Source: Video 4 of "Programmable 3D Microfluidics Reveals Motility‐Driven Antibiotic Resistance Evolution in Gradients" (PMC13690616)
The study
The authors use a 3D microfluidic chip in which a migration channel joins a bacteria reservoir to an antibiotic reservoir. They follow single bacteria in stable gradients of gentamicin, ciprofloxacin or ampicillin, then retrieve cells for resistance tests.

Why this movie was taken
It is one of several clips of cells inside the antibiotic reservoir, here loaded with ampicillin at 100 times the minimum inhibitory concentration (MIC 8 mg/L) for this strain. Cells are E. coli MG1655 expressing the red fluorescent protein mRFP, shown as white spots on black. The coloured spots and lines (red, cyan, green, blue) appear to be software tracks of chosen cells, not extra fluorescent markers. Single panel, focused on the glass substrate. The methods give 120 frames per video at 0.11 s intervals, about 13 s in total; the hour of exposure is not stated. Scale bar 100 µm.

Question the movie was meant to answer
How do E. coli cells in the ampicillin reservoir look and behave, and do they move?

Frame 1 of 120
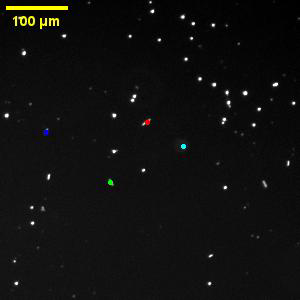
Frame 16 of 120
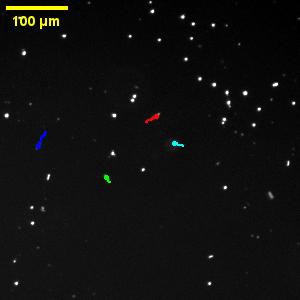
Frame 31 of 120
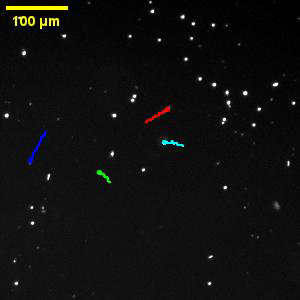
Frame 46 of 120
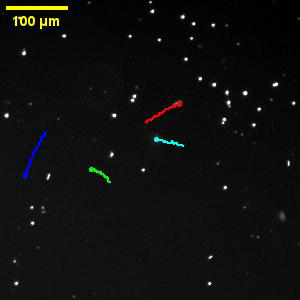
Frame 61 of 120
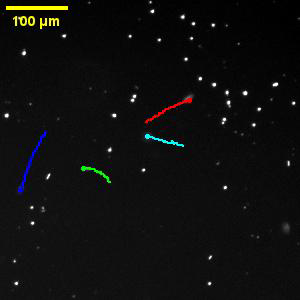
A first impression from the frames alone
A second swimmer is also unusually long, so at least two of about seven motile cells are elongated. In frames 1 and 4 the cell body sticks out on both sides of its track marker along its heading. It spans roughly 14 µm including blur, similar to the untracked longest rod measured the same way. Motion during one exposure would add only about 1 µm. Most stationary cells look compact. If this holds, elongation goes with motility here. One inference is that PBP3-type division block leaves the flagella working, while compact cells have stopped, stand upright or are damaged. Chance, blur and the choice of tracked cells are alternatives. The notes call this cell rod-like but never compare its length with the longest rod.

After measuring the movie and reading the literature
A second long rod swims in ampicillin
In this ampicillin clip a second swimming bacterium really is unusually long, but the clip does not show that long cells swim more than short ones, and long swimmers made by a related drug are already well known.

What cannot be settled comes first. There is no untreated clip, no second ampicillin clip, no frame free of overlay and no septum stain, so the cause of the length is untested. The idea that long cells are the swimmers was tested and failed in the other clips.

The observation itself holds: 2 of about 7 swimmers are long. A marker hides the middle of the red-tracked cell, but both ends protrude along its path in the first six frames. End to end it measures 15.3 to 17.1 µm in frames 1 to 5. Simulated bodies of 2 to 4 µm under such a marker read at most 10.3 µm, and a reading near 16 needs about 14.5 to 16 µm. Fake markers on real compact cells give at most 8.6 µm, and 11.6 µm on the untracked rod. The red cell is therefore longer than that rod, not similar to it. Later the marker slips aside and a continuous streak lies along the heading. That favours one joined body, filament or chain, over two separate cells. Motion adds only about 1 µm per frame.

The interpretation is weaker. Of four measurable swimmers two are long, one is intermediate and one compact; three could not be measured. Against 1 of 47 stationary cells above 9 µm, 2 of 7 gives p = 0.04, but the test was chosen after seeing the cells and becomes 0.12 with three borderline rods. A blind comparison found no difference. In ciprofloxacin, at matched resolution, cells above 10.5 µm are 0 of 33 motile and 21 of 166 stationary, the opposite pattern. Even gentamicin shows a few long objects, 2 of 112 moving, perhaps touching cells. Attached cells may also stand upright and look short, which is inference.

The likeliest story is ordinary: ampicillin blocks division and some elongated cells still swim. The paper reports elongation in strong ampicillin gradients and, separately, movement in the reservoir in this very video, and infers that elongation lowers motility. I found no passage linking an individual reservoir cell's length to swimming, but no figure could be opened.

Long swimmers under a division-blocking drug are known. Cephalexin, which binds PBP3, gives E. coli averaging up to 23 µm that still swim, about 11 µm/s at 10 µm length; the speeds here match. Ampicillin elongation on chip, with motility analysed, is also published. What remains new is two such cells at 100 times MIC, in one clip. The cell is real, the finding ordinary, and enrichment of long cells among swimmers is unlikely.

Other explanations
1. Marker or trail makes the cell look long (about 3%). For: overlay hides the middle. Against: controls and simulation, streak beside marker.

2. Motion blur (about 1%). For: the cell moves. Against: about 1.1 µm per frame.

3. Two cells swimming in line or an undivided pair or chain (about 20%, overlapping the best explanation if a chain). For: no septum can be seen at 1.61 µm pixels. Against: continuous streak and common direction for 60 frames.

4. Elongation truly enriched among swimmers (about 8%). For: 2 of about 7 swimmers versus 1 of 47 stationary cells above 9 µm, Fisher p = 0.04, chosen after seeing the cells. Against: p = 0.12 if 3 stationary rods near the cut count; blind comparison p = 0.99 with only 4 motile objects, some perhaps marker fragments; in ciprofloxacin at matched resolution the long cells are stationary, 21 of 166, not motile, 0 of 33.

5. Chance or visibility bias explains the association (about 85%). For: flat swimmers show full length while attached cells may stand upright (inference); 3 of 7 swimmers unmeasurable; one measurable swimmer is compact. Against: no stationary cell here exceeds 9.7 µm.

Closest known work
PMC5435708 (opened at passages), the nearest: cephalexin, a beta-lactam binding PBP3, elongates E. coli to a mean of 23 µm; cells keep swimming, about 11 µm/s at 10 µm; swimming fraction 39-64% while the control fell to 16%. Same: swimming beta-lactam-elongated E. coli at similar speed. Differs: cephalexin in batch culture. Left as new: only that two such cells are seen at 100 MIC ampicillin in a chip reservoir.

PMC8536744 (opened at passages): ampicillin elongates E. coli 3-4 fold on chip, with motility analysed; near or below MIC, population averages.

PMC13092526 (opened at passages): genetically elongated E. coli keep their speed and swim straighter; no drug.

PMC13690616 (source, opened at passages): elongation and residual motility reported separately.

PMC9241836 (not opened, abstract): elongated swimming Enterobacter.

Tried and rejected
Measurements against the stronger reading:
- Blind motile-versus-stationary length: AMP medians 5.2 versus 5.4 µm, p = 0.99; CIP p = 0.12; 100 MIC GEN p = 0.83. The 10 MIC GEN clip gave p = 0.0009 (5.3 versus 4.5 µm), but no swimmer above 9 µm.
- Matched resolution, above 10.5 µm: CIP 0 of 33 motile versus 21 of 166 stationary; GEN 2 of 112 versus 5 of 164.
- p = 0.12 with three stationary rods counted.
- Lower-left swimmer compact.

Set aside: streak length in frames 45-62, cut by the marker; later frames, since blur alone raises the rod from 11.0 to 12.9 µm by frame 45; blue and cyan, hidden by markers or out of focus. My first estimate of 10-13 µm for the red body, made by subtracting blur, was replaced after the simulation showed that half-maximum length nearly equals true length above 8 µm.

